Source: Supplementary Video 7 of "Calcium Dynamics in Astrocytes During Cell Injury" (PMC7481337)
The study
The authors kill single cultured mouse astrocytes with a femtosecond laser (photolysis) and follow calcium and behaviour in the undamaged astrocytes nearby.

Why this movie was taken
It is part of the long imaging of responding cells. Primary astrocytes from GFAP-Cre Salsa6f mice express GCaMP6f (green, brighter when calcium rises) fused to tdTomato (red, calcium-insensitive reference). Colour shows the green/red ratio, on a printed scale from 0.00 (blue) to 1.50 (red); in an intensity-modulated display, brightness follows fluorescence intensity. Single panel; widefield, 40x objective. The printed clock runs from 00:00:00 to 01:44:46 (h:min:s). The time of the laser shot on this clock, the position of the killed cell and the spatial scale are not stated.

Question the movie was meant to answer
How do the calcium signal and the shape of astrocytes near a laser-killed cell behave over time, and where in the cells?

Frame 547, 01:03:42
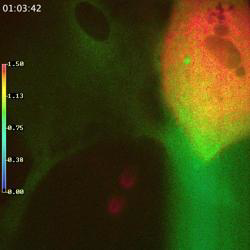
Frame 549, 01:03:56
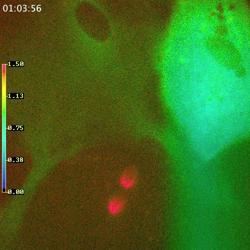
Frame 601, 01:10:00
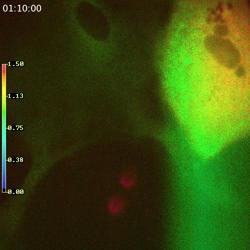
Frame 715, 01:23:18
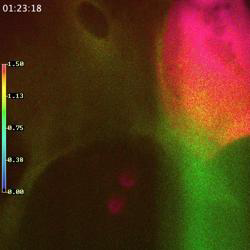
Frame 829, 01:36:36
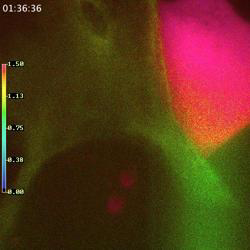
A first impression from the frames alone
Shape change follows the duration of the calcium rise, not its height. Seen: at 01:03:42 the large cell reaches about 1.3-1.4 over its body, and earlier spikes at its nuclear end are similar (50:52), yet the border, tip and nuclear outline do not move. From about 01:18 a ratio in the same range that no longer falls is accompanied by tip thinning, withdrawal from one flank and contraction into a wedge. Known: sustained calcium activates myosin light chain kinase, calpain and gelsolin, and brief spikes can be too short for this. Inference: the cell filters calcium by duration, so many 14-28 s spikes are mechanically harmless and a plateau of several minutes is not. The notes describe the contraction but do not make this comparison within one cell.

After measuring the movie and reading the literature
Brief calcium spikes leave an astrocyte's edge unmoved
In one astrocyte none of 17 later calcium spikes was followed by lasting edge movement, while the longer response to a neighbour's death (1 of 1) was followed by a small inward shift and the final off-scale rise (1 of 1) accompanied contraction, so duration cannot be told apart from height.

The claim is that an astrocyte beside a laser-killed cell ignores brief calcium spikes but contracts when an equally high rise lasts. The deciding test, equal height with different durations, cannot be run here, and one test that could be run came out against the stated minutes-long threshold. All counts come from one cell.

What holds: after 0 of 17 spikes between 34.8 and 70.5 min did the left margin leave its spike-free range (shifts -1.18 to +0.79 px; null SD about 1.1 px). Only one, at 63.7 min, was high across the body (1.30-1.40, but 0.93 at the tip). From 66 min the floor climbs, spikes crowd together, and the ratio stops recovering. The flank dims from 77 min, the nucleus has moved about 7 px by 86 min, and the margin is 6-12 px further in at most rows by 85 min. This happens once.

What does not hold: the late signal is not a prolonged spike. It ramps and clips at the top of the scale at 82-84 min, before the main withdrawal. Only early dimming occurs at a ratio below the matched spike. Ratios drift up elsewhere in the frame, and the authors' own plots show a still region drifting similarly. Each spike is a single 14 s sample. Height and duration rise together.

An earlier response did precede movement. The shot is visible at 26:08. The cell stays high for about 42 s and its margin is then 5.47 px further in, 7 of 7 rows, against a pre-shot null maximum of 0.29 px; upper rows partly recover. This contradicts 'minutes needed', but fits grading by duration, by height, or mechanical release by the killed neighbour, which is untested.

Against a simple accumulated dose, the left flank had more excess calcium signal before 66 min than in the eleven minutes before it dimmed (0.33 against 0.19). Sub-pixel nuclear drift from 70-74 min leaves cause and effect unordered. Overload in a failing, phototoxically stressed or rounding cell is my leading account, but no viability marker exists.

None of 4 other movies offers a second case. The film best fits legend S4, cells that spike more often. The seven source images I opened show no such contraction; Image_2 plots a slowly retracting edge with rising ratio. Figures 1, 2, 4, 5, 9, 11 and 12 were not opened as images. Nearest known is duration-dependent actin reset (PMC5140269); astrocytes can also retract without calcium influx (PMC3210454).

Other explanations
1. Duration filter as stated (minutes needed, height irrelevant): about 0.1. For: 0 of 17 spikes moved the margin; flank dimming starts at 77 min with left-flank ratio near 1.1, below the 1.31 spike in the same spot. Against: a response of about 42 s was followed by a 5.5 px shift, and the ratio clips before the main withdrawal.

2. Peak height or total load: about 0.15. Clipping and 14 s sampling leave height open. Against a simple unreset integral: left-flank excess above 0.9 was 0.33 ratio-min before 66 min but 0.19 in 66-77 min, just before dimming; nuclear side 0.55 against 1.83, top 0.84 against 1.01.

3. Contraction, detachment or phototoxicity first, with calcium, thickness and focus following: about 0.1. Nuclear drift of under 1 px begins at 70-74 min.

4. Display or bleaching artefact as the whole account: under 0.05, since outline and nucleus move. But another region drifts from 0.48 to about 1.0, and the authors' own plots show a central region rising from about 1.5 to 2.6 with no movement, so late ratios are not a pure calcium scale.

5. The 26 min shift is mechanical release by the killed neighbour, not calcium: open and untested. It would remove the evidence for grading by duration. Glow from flashing neighbours alone is unlikely.

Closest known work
Nearest opened: PMC5140269 (CaAR; passages). Brief calcium pulses, including after laser ablation, reorganise cortical actin and reverse within about two minutes; calcium-influx duration correlates with actin kinetics. Same: duration matters for the cytoskeleton. Differs: not astrocytes, actin measured, no terminal contraction. Left as new: only one astrocyte with a spike / 42 s / terminal series, confounded by height.

PMC3210454 (passages): primary astrocytes retract after sublytic toxin, actin-dependent but independent of calcium influx. Same: live astrocyte retraction. Differs, and warns: calcium influx need not cause it.

PMC7481337 (source, opened): spiking and slow trailing-edge retraction only.

PMC9364045 (search opening only): single-cell photolysis disrupts Ast1 calcium activity; same assay, no contraction mentioned there.

PMC11232372 (search opening only): calcium-filled injured neurons and calpain-mediated death.

From memory, untested: long calcium events preceding myelin sheath retraction through calpain; not returned by search.

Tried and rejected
Maximum-gradient edges jumped between two borders at y=60, 120 and 140, so half-maximum profiles averaged over seven rows replaced them. Whole-cell area was not measured: the cell runs out of frame. The spiking neighbour as a control was rejected: from about 74 min its colour equals that of the empty dead-cell area. Comparisons across the scale switches were rejected. The first tracking script failed and was rewritten. Video_6 was not counted as a repeat: a 1,340 s record of other behaviour. My first draft miscounted the events from 41 to 71 min in a check (14, not 15); the a check count of 17 replaces it.

